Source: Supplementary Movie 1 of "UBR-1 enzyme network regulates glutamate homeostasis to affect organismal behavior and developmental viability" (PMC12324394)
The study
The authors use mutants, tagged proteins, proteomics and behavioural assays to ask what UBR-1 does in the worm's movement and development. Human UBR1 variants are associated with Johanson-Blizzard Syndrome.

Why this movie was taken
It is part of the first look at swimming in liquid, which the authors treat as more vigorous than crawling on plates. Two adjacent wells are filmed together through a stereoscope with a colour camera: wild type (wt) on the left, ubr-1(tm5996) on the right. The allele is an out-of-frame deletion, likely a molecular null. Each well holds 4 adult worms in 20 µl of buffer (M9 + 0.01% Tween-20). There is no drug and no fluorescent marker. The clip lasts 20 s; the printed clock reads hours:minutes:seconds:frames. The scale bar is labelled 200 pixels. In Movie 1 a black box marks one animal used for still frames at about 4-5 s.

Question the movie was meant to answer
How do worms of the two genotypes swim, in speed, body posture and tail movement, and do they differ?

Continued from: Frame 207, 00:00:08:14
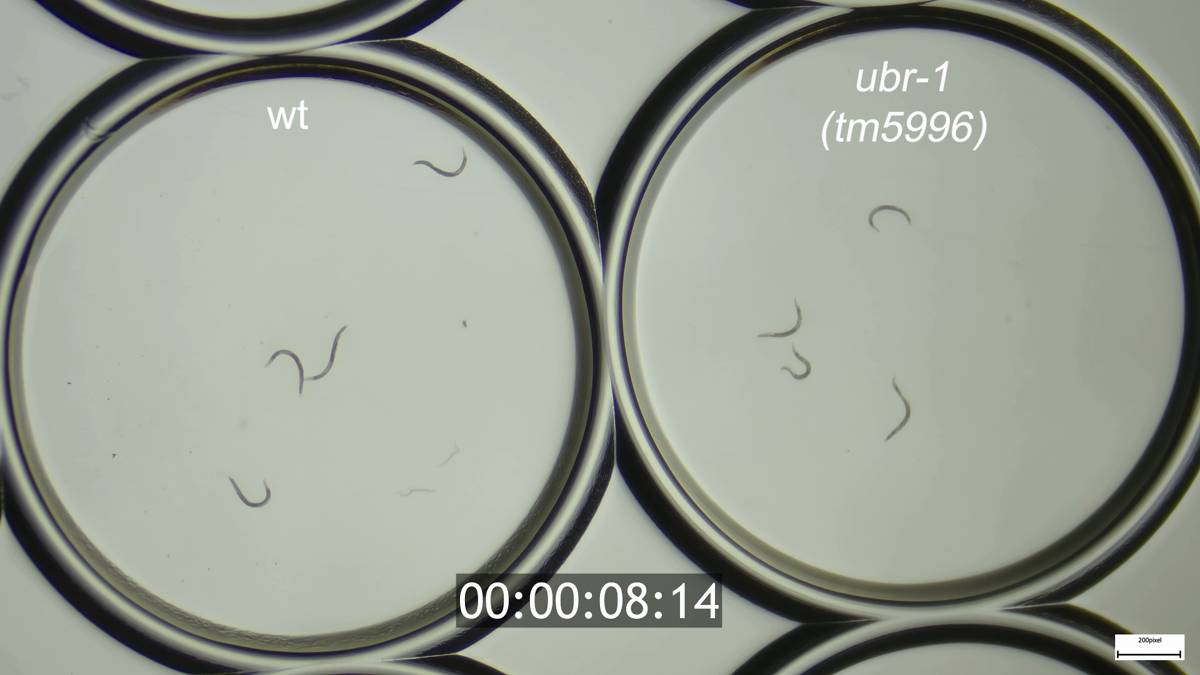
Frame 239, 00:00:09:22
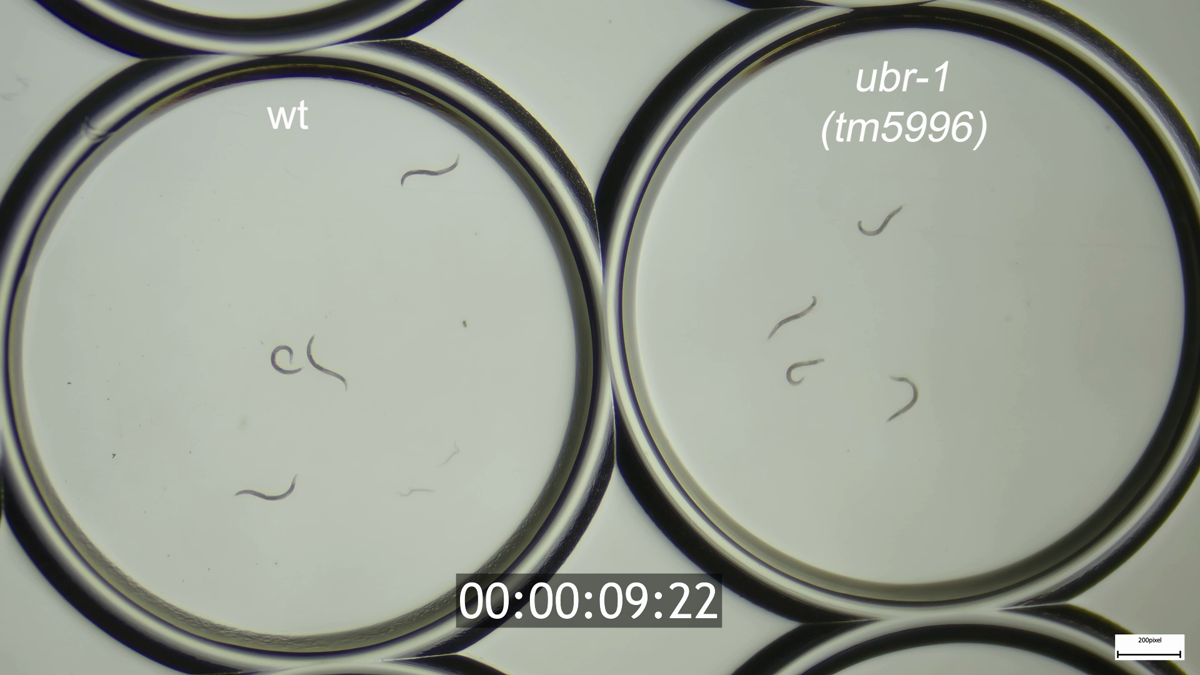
The lower of the formerly paired *ubr-1* worms completes a very slow half-cycle of a reversal. The long-held bend persists at mid-body for roughly another 0.4 s, then runs out toward the head within about 0.2 s. Behind it, the tail bends to the other side and tightens into a hook over the next 0.67 s, spreading headward. The tail had been bent to the first side for about 2.4 s, as long as nearly two full cycles of the wild-type reversal by the wall. Both muscle sides can therefore contract, and late handover or slow passage of the bend explains this animal better than weakness of one side. The new hook also tightens with the pair apart, so contact is not needed.

Its partner and the formerly boxed mutant, both swimming forward, take about 0.75–1 s per cycle, while the lowest mutant takes about 0.7 s. Two forward wild-type worms take about 0.7 s, and a third slows to more than 1 s as it bends deeply. The wild type by the wall is still reversing, at about 1.2 s. Forward beating in *ubr-1* worms thus looks slower in some individuals, not all.

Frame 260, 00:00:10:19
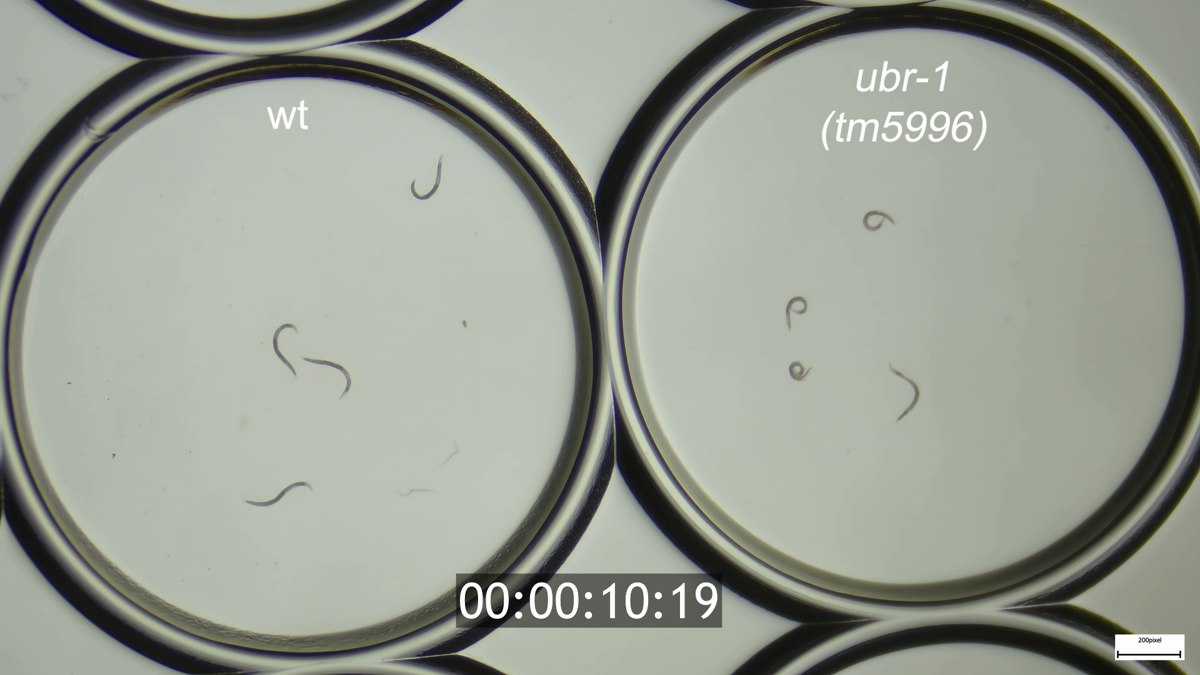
Three of the four *ubr-1* worms now wind up into a loop, so strong contraction on one side is a recurring state in this group. In the lower of the formerly paired worms, the tail-led bend has spread over the body, and the head then bends to the same side, closing a full ring that tightens until the tail tip pokes out. Its tail has now been bent this way for about 2 s, after about 2.4 s on the other side, so delayed release affects both muscle sides. A reversal ending in a coil resembles the wild-type reversal and turn seen earlier, but runs much more slowly.

Its former partner and the uppermost mutant first pass through near-straight postures, then curl their heads into loops in about 0.3 s, again showing that anterior muscle can shorten quickly. The lowest mutant keeps alternating, at about 0.8 s per cycle.

The coiled central wild type opens, bends the other way and returns, while the lowest wild type cycles in about 0.6 s. The one by the wall is still swimming backward, so its slow beat should not be pooled with the forward swimmers.

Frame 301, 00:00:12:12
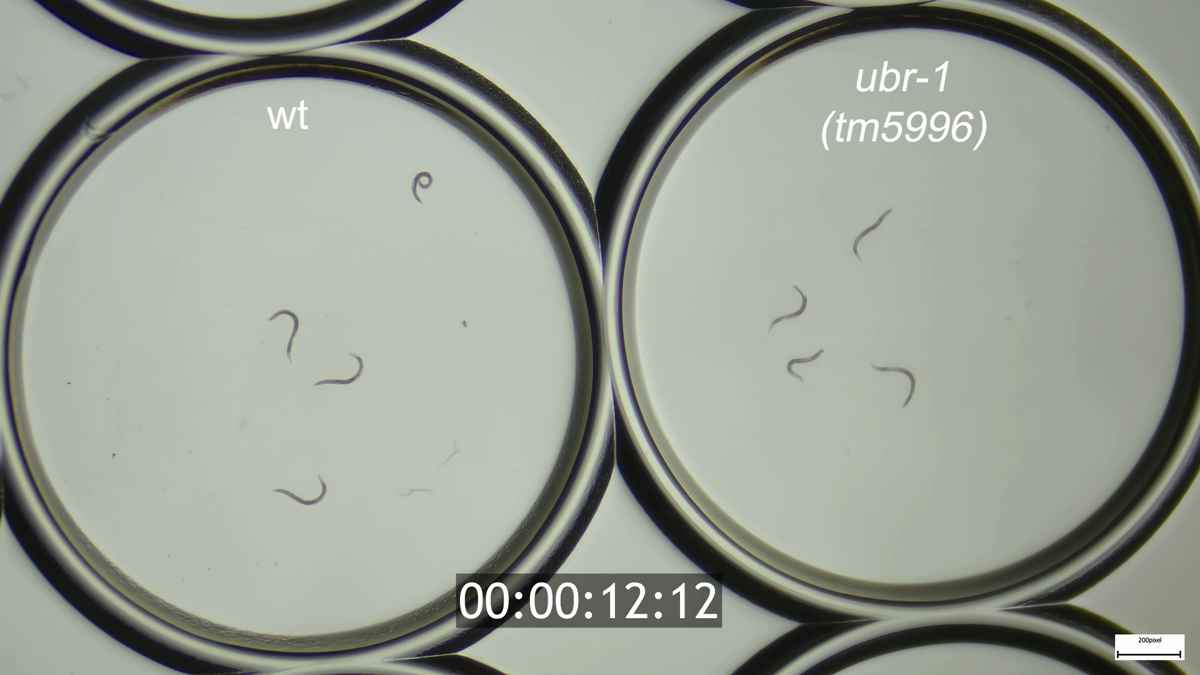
The lower of the formerly paired *ubr-1* worms opens its ring because its head, not its tail, changes sides. The ring stays closed for about another second, about 1.5 s in all, then opens within about 0.3 s as the head swings out and bends the opposite way. The tail remains hooked to the same side. Anterior muscles thus complete a handover that posterior muscles do not, perhaps from excess excitation or weak inhibition near the tail.

Its partner and the uppermost mutant leave their head loops sooner. The uppermost then cycles in about 0.8 s, and the lowest mutant also takes about 0.8 s, so it is slow but regular.

All three upper wild-type worms also coil. The two central ones release their rings in about 0.5 s. The one by the wall closes its coil at the end of a reversal of about 5 s, so this is probably a turn. Coil duration separates the genotypes better here than coiling itself. The lowest wild type beats every 0.56–0.63 s, clearly faster than these two mutants.

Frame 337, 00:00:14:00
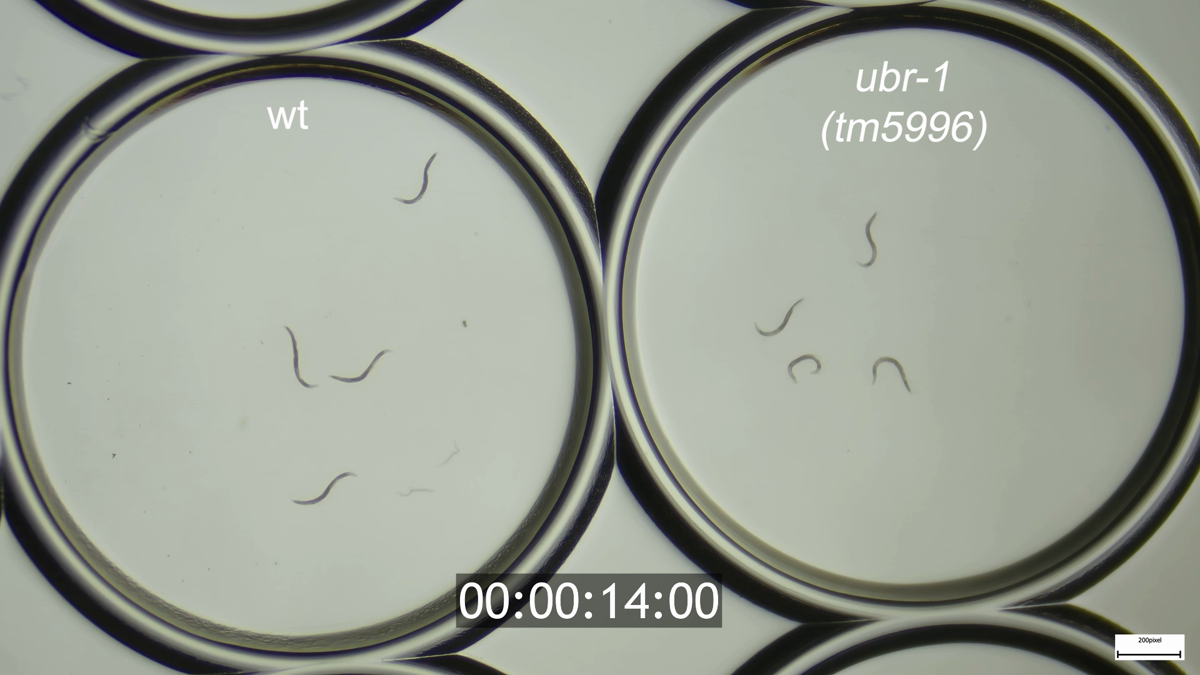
The lower of the formerly paired *ubr-1* worms bends its head and tail on different schedules, which points to a local fault in posterior handover, not whole-body stiffness. The tail stays hooked to one side for the whole 1.5 s. The head swings out and curls back about once per second, and when it curls toward the hooked tail the body closes a ring, which reopens within about 0.3 s. Waves now start at the head, so the worm has gone from reversing to forward swimming without releasing its tail. Posterior muscles may be over-excited or poorly inhibited while the anterior circuit still alternates.

Its partner cycles in about 1 s. The uppermost mutant takes about 0.9 s, then about 1 s as its head tightens from a hook into a hairpin. The lowest mutant takes about 0.8–0.9 s, against about 0.7 s in the two central wild-type worms. The wild type by the wall uncoils within 0.5 s and swims forward at about 0.62 s per cycle, half the cycle time of its reversal, which confirms that its earlier slow beat was a matter of direction.

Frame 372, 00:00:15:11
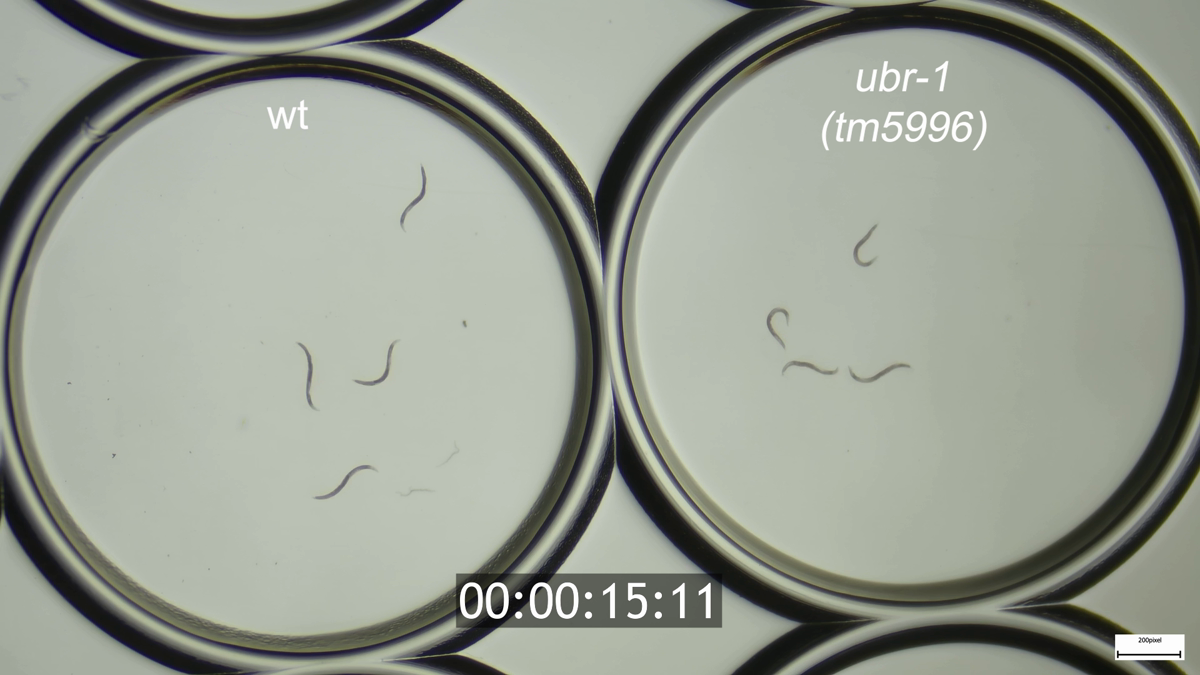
The two free-swimming *ubr-1* worms keep a regular but slower rhythm, and rate separates them from wild type over this interval. The uppermost mutant and the lowest mutant each take about 0.9–1.2 s per cycle. All four wild-type worms, including the one by the wall that now swims forward, take about 0.6–0.8 s. The mutant circuit can therefore sustain alternation while taking longer per cycle, probably through delayed handover between sides.

The long-curling mutant curls its head toward its tail once more, opens within about 0.3 s and then sends only shallow waves down its body. Its tail keeps its hook to the same side throughout, as head and mid-body alternate at about 0.9 s per cycle, so posterior contraction has become steady while the rest of the body beats. Its partner coils its head tightly, opens and nearly straightens in a new orientation, possibly a turn, and its tail does swing to both sides. A fixed tail is therefore not shared by every mutant. The ends of these two worms come close, so contact may contribute.

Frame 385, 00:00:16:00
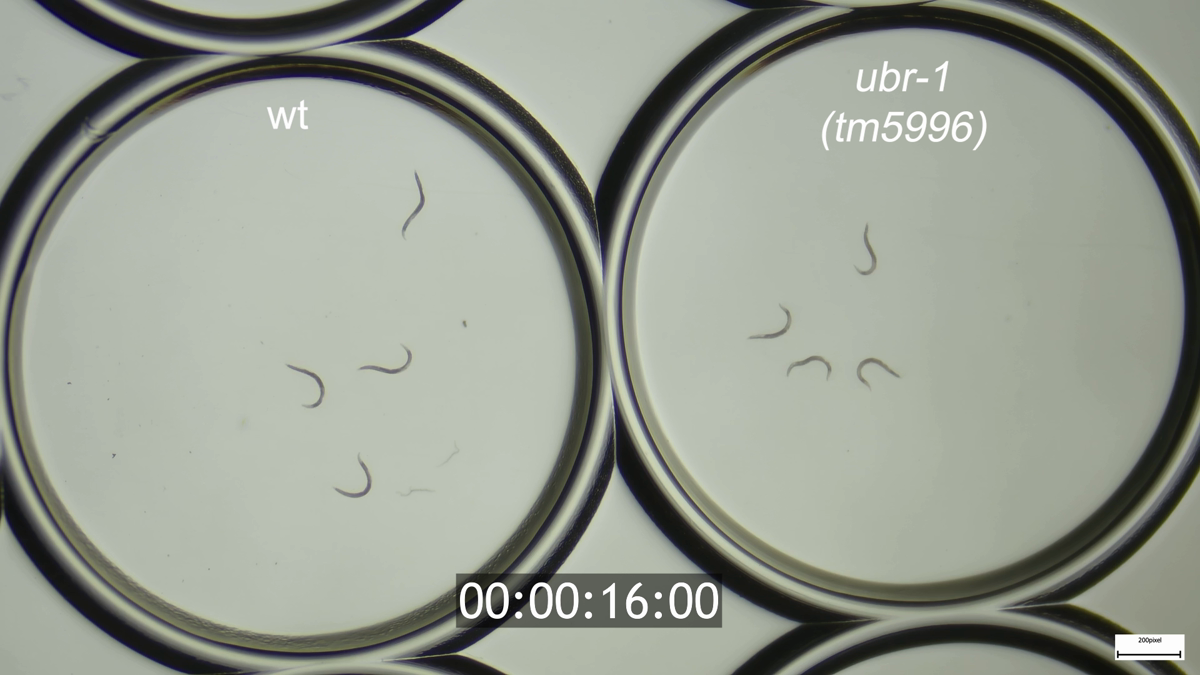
All four *ubr-1* worms switch bending sides at least once at head or mid-body in this 0.54 s, showing that the whole group can alternate when the head is not coiled. Timing within the switch is informative: for the first 0.17 s the uppermost worm and the partner that had coiled only tighten their existing hooks, then each opens and bends the other way over about 0.3–0.4 s. The lowest mutant similarly deepens its U before flipping to an arch. That opening takes about as long as a whole wild-type half-beat, 0.3–0.4 s, so the preceding hold lengthens the cycle. This favours late handover between opposing muscles over slow contraction, though half a cycle per worm is little evidence.

In the right-hand central wild type, a bend starts at the head, spans mid-body about 0.2 s later and moves into the tail half as an opposite bend forms behind it, so the wave reaches the tail. In the long-curling mutant the body forms only a moderate arch and the tail keeps its hook to the same side, so its posterior contraction still persists.

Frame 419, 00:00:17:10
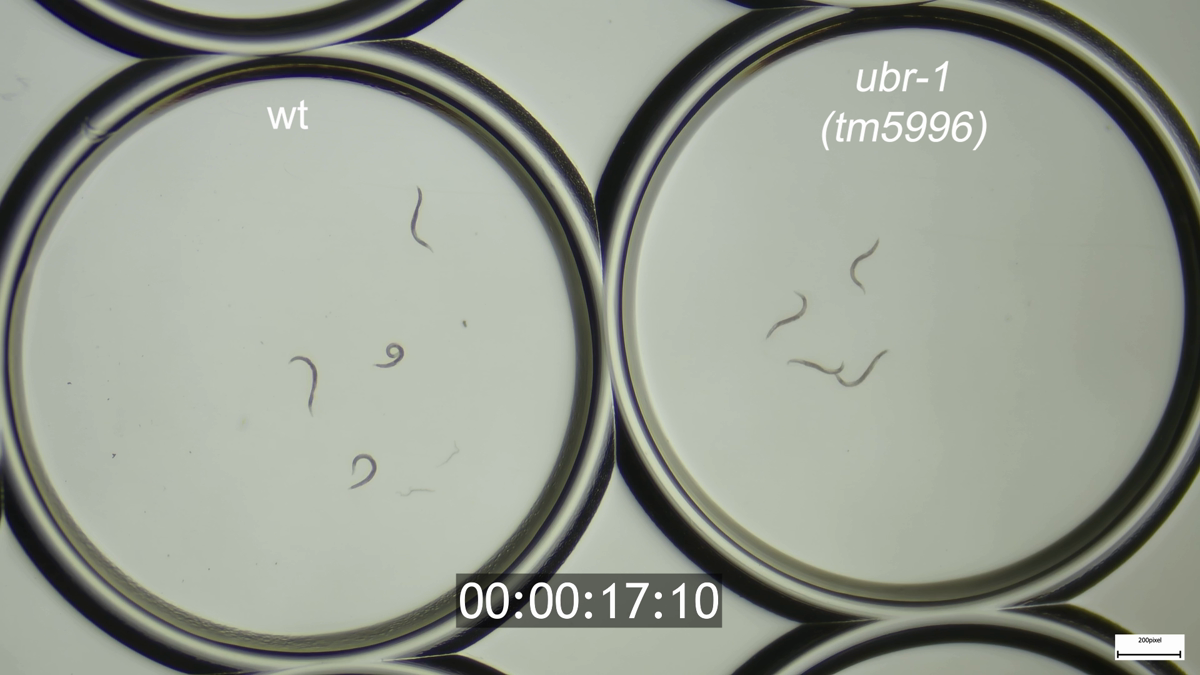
The long-curling *ubr-1* worm finally releases its tail. The hook fades at about 17 s, after roughly 8 s on one side, and the posterior body straightens while the head keeps beating at about 0.9 s per cycle. The block was therefore reversible, and it outlasted many beats of the head. Two other mutants, the uppermost and the lowest, are also steady but slow, at about 0.9–1.1 s, so the circuit can be slow without a fixed tail. The fourth mutant, the long-curler's former partner, takes about 0.7–0.8 s, matching the lowest wild type, so rate again overlaps between genotypes.

Strong coiling is now seen only in wild type. The right-hand central worm curls its head into a ring and tightens it over about 0.45 s, perhaps starting a turn. Its left neighbour holds a deep bend, then changes direction: its bends now start at the tail, so it begins to swim backward and its cycle lengthens to over a second. The two lower mutants touch, so contact may influence their next bends.

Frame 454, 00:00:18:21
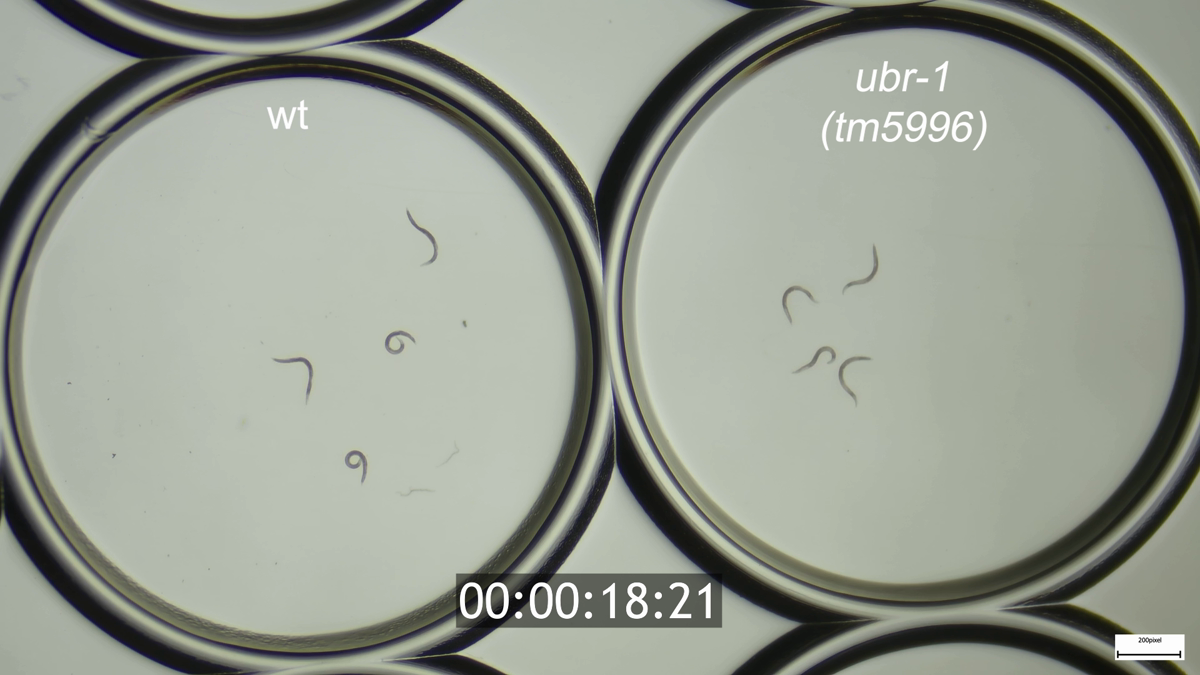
Three of the four *ubr-1* worms hold a regular but slightly slow rhythm: the uppermost, the one to its left and the right member of the lower pair each take about 0.8–0.95 s, with waves running from head to tail. The fourth, the former long-curler, folds its head into a hairpin toward one side, straightens and hooks the other way, while its tail is now nearly straight. The lower pair separates midway and the right-hand worm keeps its pace, so contact probably does not set its rhythm.

Wild-type rhythm is interrupted by turns and by a reversal. The right-hand central worm keeps its head coiled into a ring for about 0.8 s in all, opens to nearly straight, then coils again within another 0.5 s. The lowest coils its head into a ring and holds it for at least 0.25 s. The left central worm is swimming backward, and its cycle of about 1.2 s, slower than any forward mutant here, is close to that of the wild-type reversal seen earlier by the wall. Rate therefore has to be compared within one swimming direction. The mutant's 8 s tail hook remains unmatched in wild type.

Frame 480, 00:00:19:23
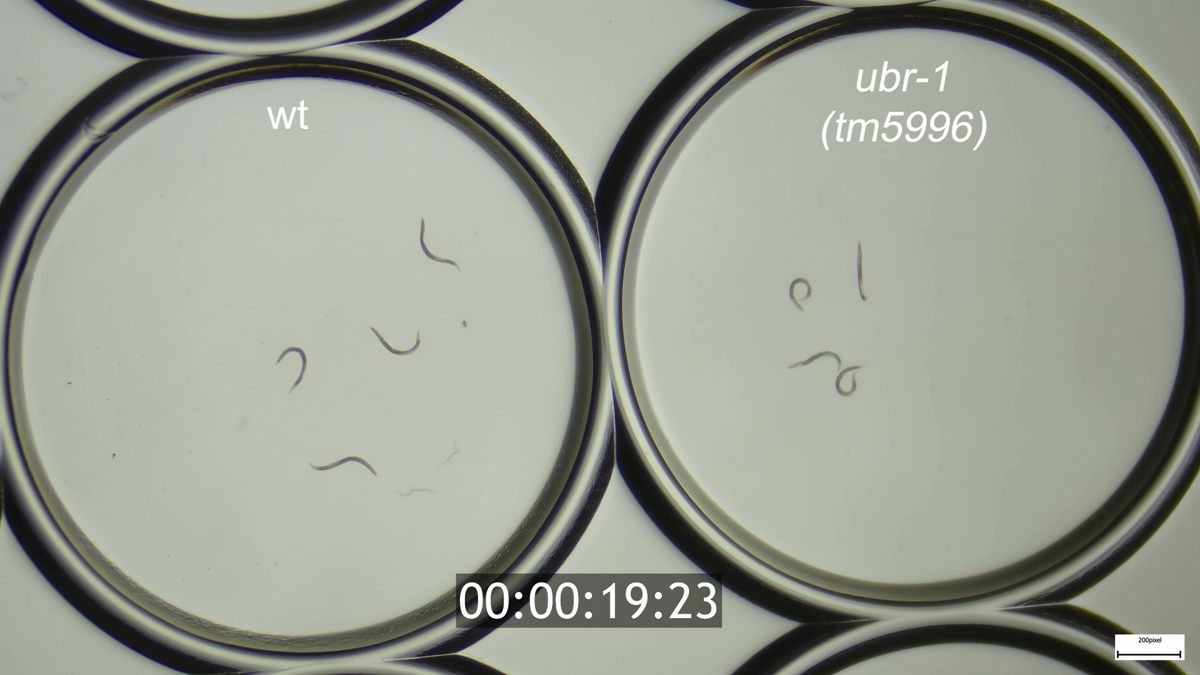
In the *ubr-1* worms, steady alternation gives way to strong one-sided contraction of the head half. The left-hand worm and the right member of the lower pair each bend both ways and return to a similar posture in about 0.8 s, then both curl their heads into rings or near-rings over about 0.4 s. The uppermost keeps its head curled for at least 0.54 s and straightens within about 0.2 s. Late handover between opposing muscles still fits, though these could equally be turns, because wild-type worms also coil at the head.

The lowest wild-type worm opens its ring within 0.17 s and resumes beating at about 0.75 s per cycle. Its right-hand central neighbour holds its ring for another 0.38 s before uncoiling and bending the other way, and the left central worm is still swimming backward.

Across this clip, mutants retain strong contraction at the head but tend toward slower forward beating, with overlap between individuals. The clearer difference is at the tail: in wild-type forward swimmers the wave reaches the tail, whereas in the uppermost mutant it arrives weakly and in the former long-curler the tail stayed hooked for about 8 s.

